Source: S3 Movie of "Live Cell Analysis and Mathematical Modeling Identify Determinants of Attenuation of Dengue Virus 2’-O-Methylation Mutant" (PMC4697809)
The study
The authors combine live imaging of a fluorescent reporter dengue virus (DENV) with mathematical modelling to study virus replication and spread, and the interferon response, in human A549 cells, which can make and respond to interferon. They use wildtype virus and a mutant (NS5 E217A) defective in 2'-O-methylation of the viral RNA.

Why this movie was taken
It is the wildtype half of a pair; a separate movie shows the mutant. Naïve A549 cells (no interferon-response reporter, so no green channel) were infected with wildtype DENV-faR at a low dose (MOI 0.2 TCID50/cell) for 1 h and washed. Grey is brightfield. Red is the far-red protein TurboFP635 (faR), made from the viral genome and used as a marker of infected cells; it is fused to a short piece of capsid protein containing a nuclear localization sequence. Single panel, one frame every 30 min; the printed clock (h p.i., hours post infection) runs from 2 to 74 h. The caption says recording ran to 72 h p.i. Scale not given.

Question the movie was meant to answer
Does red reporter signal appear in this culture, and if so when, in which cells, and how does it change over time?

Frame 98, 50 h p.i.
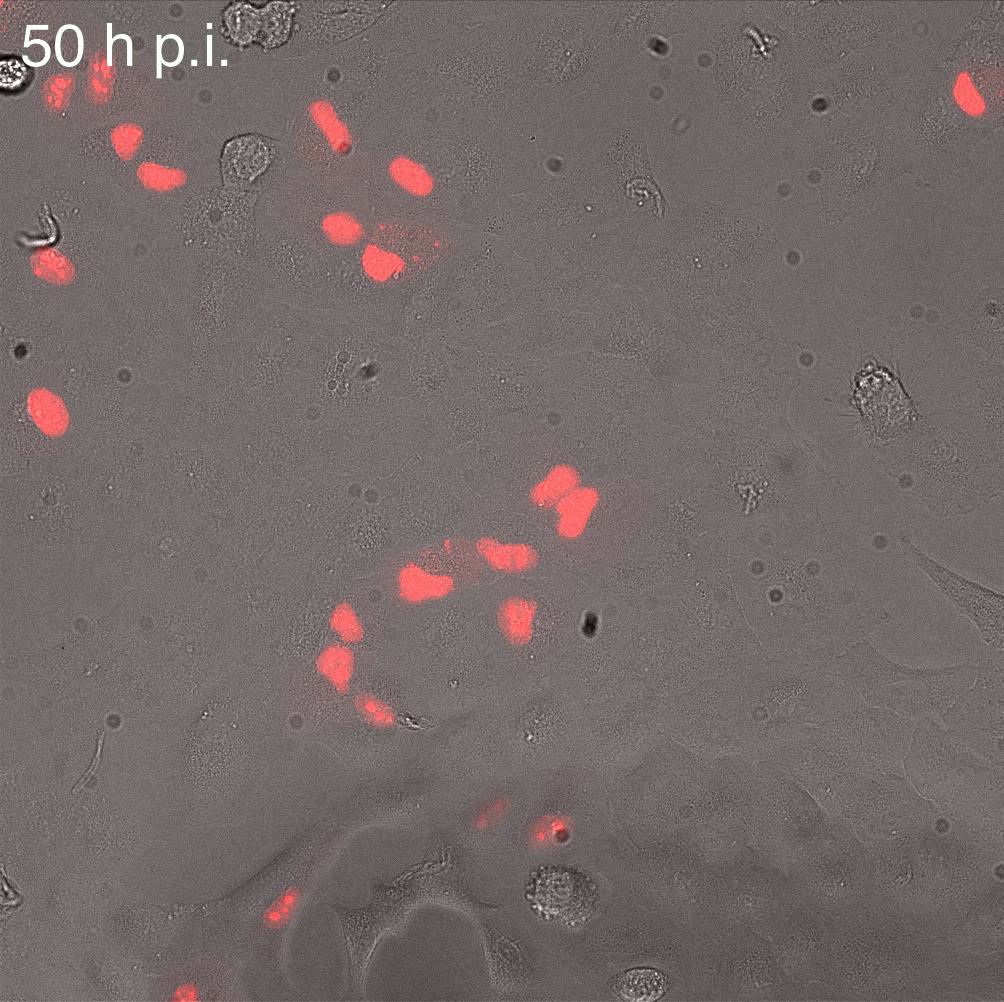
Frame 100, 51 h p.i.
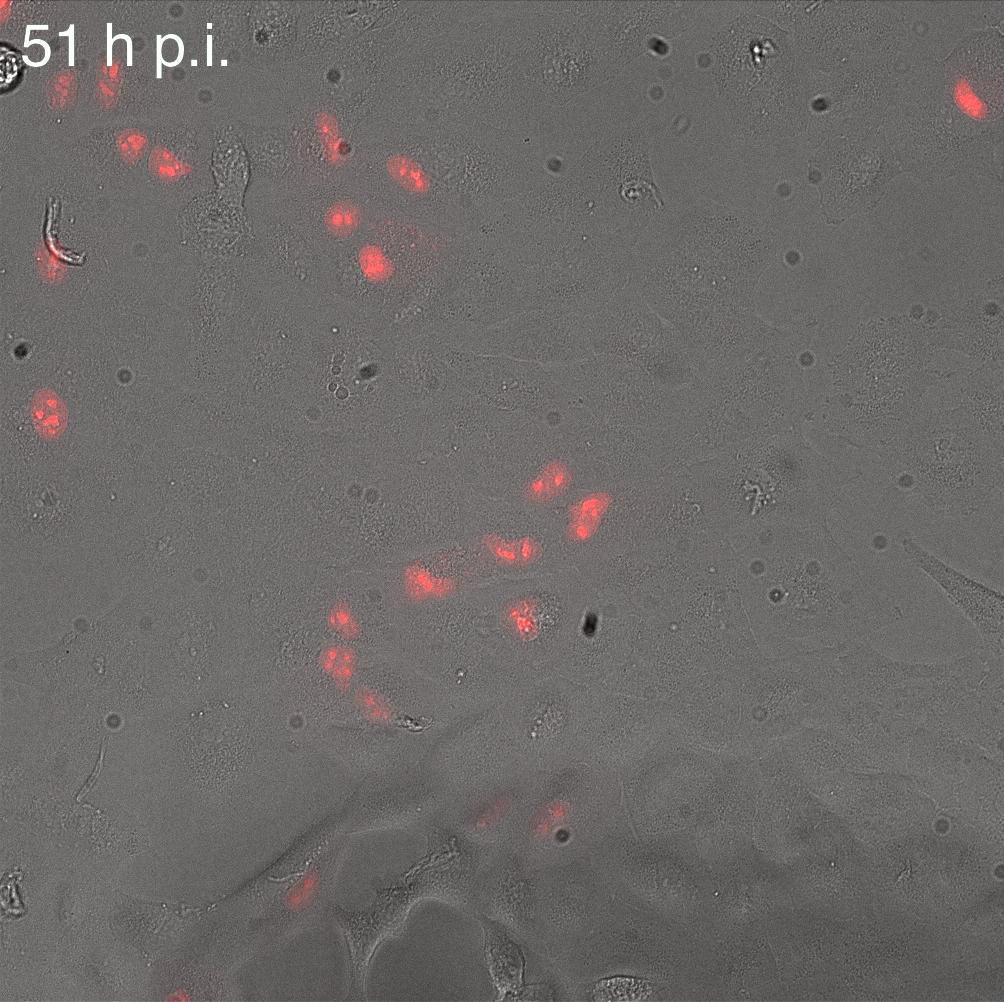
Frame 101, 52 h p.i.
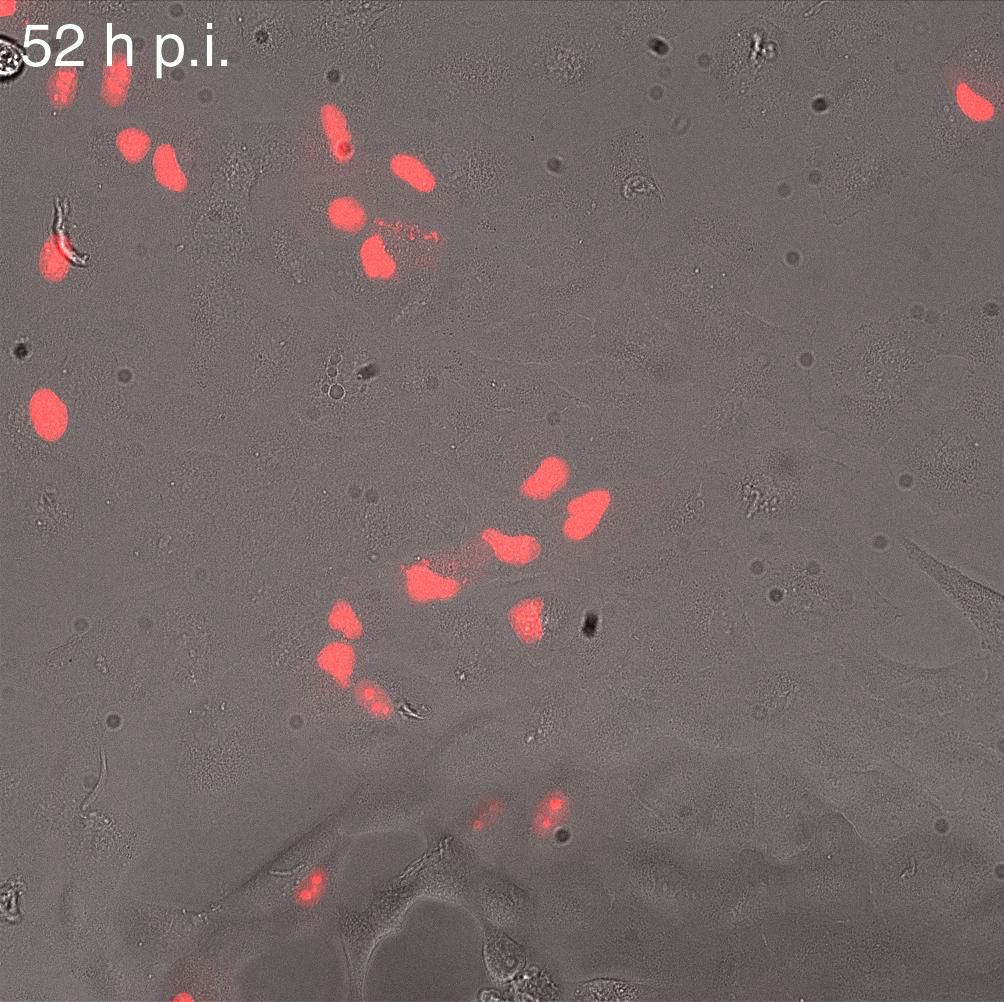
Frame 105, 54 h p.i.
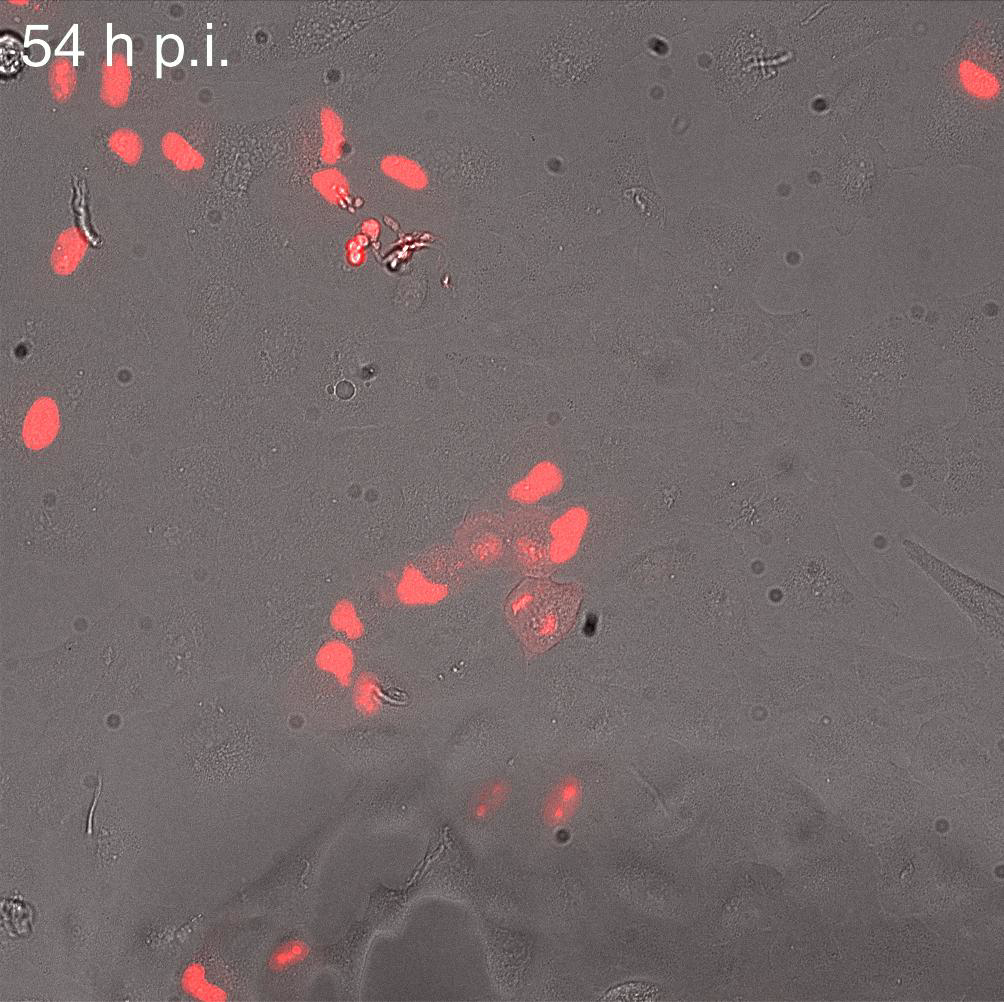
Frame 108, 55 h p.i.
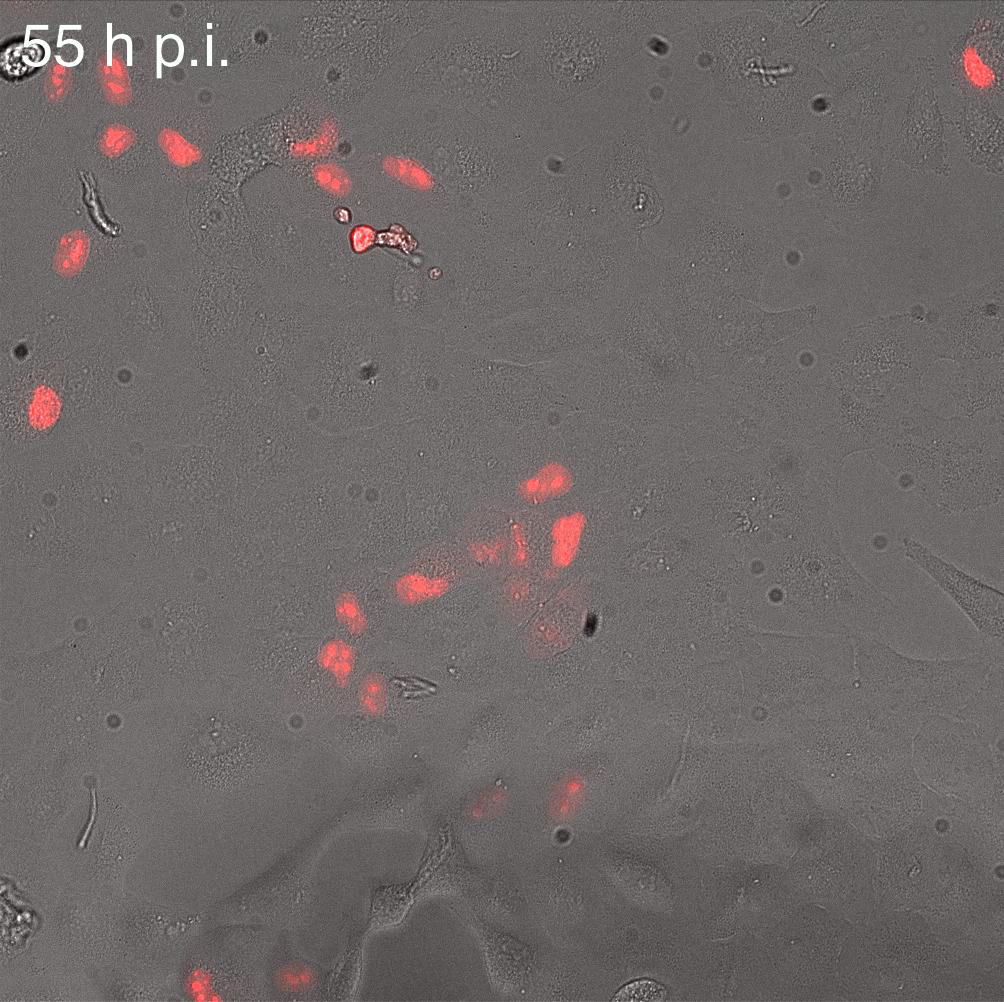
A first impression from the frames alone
Cytoplasmic reporter granules precede death in both cells that show them. By about 49-50 h two cells carry TurboFP635 granules in the cytoplasm beside indented nuclei. One breaks up at about 53 h. The other, which the 54 h note used as evidence against a warning sign because it was intact, is by position the same cell that retracts at 56 h and is a condensed corpse by 59 h. So both granule-bearing cells died, roughly 4 and 9 h after granules appeared. A normally nuclear reporter collecting in cytoplasmic granules could reflect nuclear leakage, autophagy or lysosomal capture, or capsid-fragment aggregates such as on lipid droplets, where dengue capsid is known to bind.

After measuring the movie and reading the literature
Red specks precede death in some infected cells
In two of six dengue-infected cells seen to die (perhaps three), the normally nuclear red marker also gathered into specks outside the nucleus 3 to 14 hours before, but the other three died with no clear specks just beforehand, and whether specks predict death is untested.

What decides the claim could not be tested: there is no marker for lysosomes, lipid droplets or caspases, no blind scoring, and too few cells for statistics. The other movies did not clearly repeat it (0 of 3).

What the first reader saw is there. In the lower-right cell of the upper family, red specks appear beside an indented nucleus at about 48 h and remain at 52 h; half an hour later the cell is a cluster of blebs. A ring score of red specks rises from at most 9 to 25-47 in frames 93-96. The middle-family cell has weaker, on-and-off specks from about 45.5 h. Followed frame by frame, it is the same cell that retracts at 56 h and collapses at 59-59.5 h, so the correction to the earlier note is right. A third cell shows specks at 66.5-67.5 h and blebs at 69.5 h, but a neighbouring corpse and a low score weaken it.

Of six red cells followed to death, two securely and one less securely had specks in the hours before. Three had none clear: one died at 60 h and one at 61.5 h with scores of 2-9, and one was a corpse by 69 h. Specks after division came in cells that then lived 12 to 20 h more. An upper-left cell with faint specks was alive at the end, though it was watched for less than the longest lag. Six tracked survivors never scored above 11, but the score misses weak specks. So specks came before some deaths; they are not required, and a predictive value is untested.

In the mutant movie the one clear death had no prior specks at the sampling used. In S1, haze came before deaths and specks mostly lay by corpses.

The favoured explanation is ordinary: a stable red protein collects in vesicles or aggregates near the nucleus in long-infected cells, as red proteins resist lysosomal breakdown. Against it, measured haze did not separate the speck cells from survivors. Lipid-droplet binding is unlikely: the reporter has about 34 capsid residues, and the droplet-binding ones are at 50 and 54.

The passages of the paper read mention no specks, and S11 Fig, made from this movie, is too sparse to show them. This is a real but small observation and most likely a new case of known red-protein behaviour.

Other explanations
1) Puncta as a true early stage of dying: about 20%. For: both secure cells, and 3 of 4 with new interphase puncta, died; six long-tracked survivors (tracks 0, 1, 2, 5, 21, 22) never scored above 11. Against: 3 of 6 deaths had no clear puncta beforehand; lags 3 to 14 h; faint specks in a cell still alive; the score is insensitive, so low scores in survivors are weak evidence.
2) Leftovers of mitosis: about 15%. Fits puncta at 36-41 h and at frames 107-113. Against for the later ones: upper-cell onset is about 8 h or more after early puncta had cleared.
3) Lipid-droplet binding through the capsid fragment: under 5%. About 34 N-terminal residues only; the droplet determinant is L50/L54 in alpha2.
4) Uptake of debris from dying neighbours: about 7%. Unlikely for the upper cell (no red corpse nearby before 52 h); possible for the third cell and S1.
5) Display or compression artefact: under 3%. Puncta persist over frames and are visible in raw frames; the regional counter found none in a blank area.

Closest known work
Nearest opened: PMC9385206, red fluorescent proteins resist lysosomal proteolysis and accumulate in lysosomes. Same: red puncta from a stable red protein. Differs: other red proteins, no virus, no timing to death. Left as new: only the description in 2 (possibly 3) dengue-infected cells of such puncta 3 to 14 h before death.
PMC2760139 (opened): full-length dengue capsid on lipid droplets through alpha2 residues that the reporter lacks.
PMC9640912 (opened): live dengue imaging with an NLS reporter; no puncta or death in the passages read.
PMC5342341 (abstract only): tetrameric DsRed aggregates with autophagy and injury in mice.
PMC7354628 (abstract only): dengue alters nucleoporins, a possible route to leakage.
PMC10127671 (abstract only): hepatitis B core moves from nucleus to cytoplasm with division.

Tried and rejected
A global spot detector gave no output. A regional spot counter found nothing in a blank area but was dominated by nuclear edges in crowded ones. The ring score picked out the upper cell but missed weak puncta visible by eye, and automatic tracks swapped in crowds, so fates were read by eye. Ring haze did not separate granule cells from survivors, against my favoured explanation. Nuclear brightness as a predictor was dropped because of clipping; the unclipped dim frames were not measured. A close-up meant for the middle cell was cropped too low (second picture); checks stand instead. The rounded cell at frame 141 was left undecided.

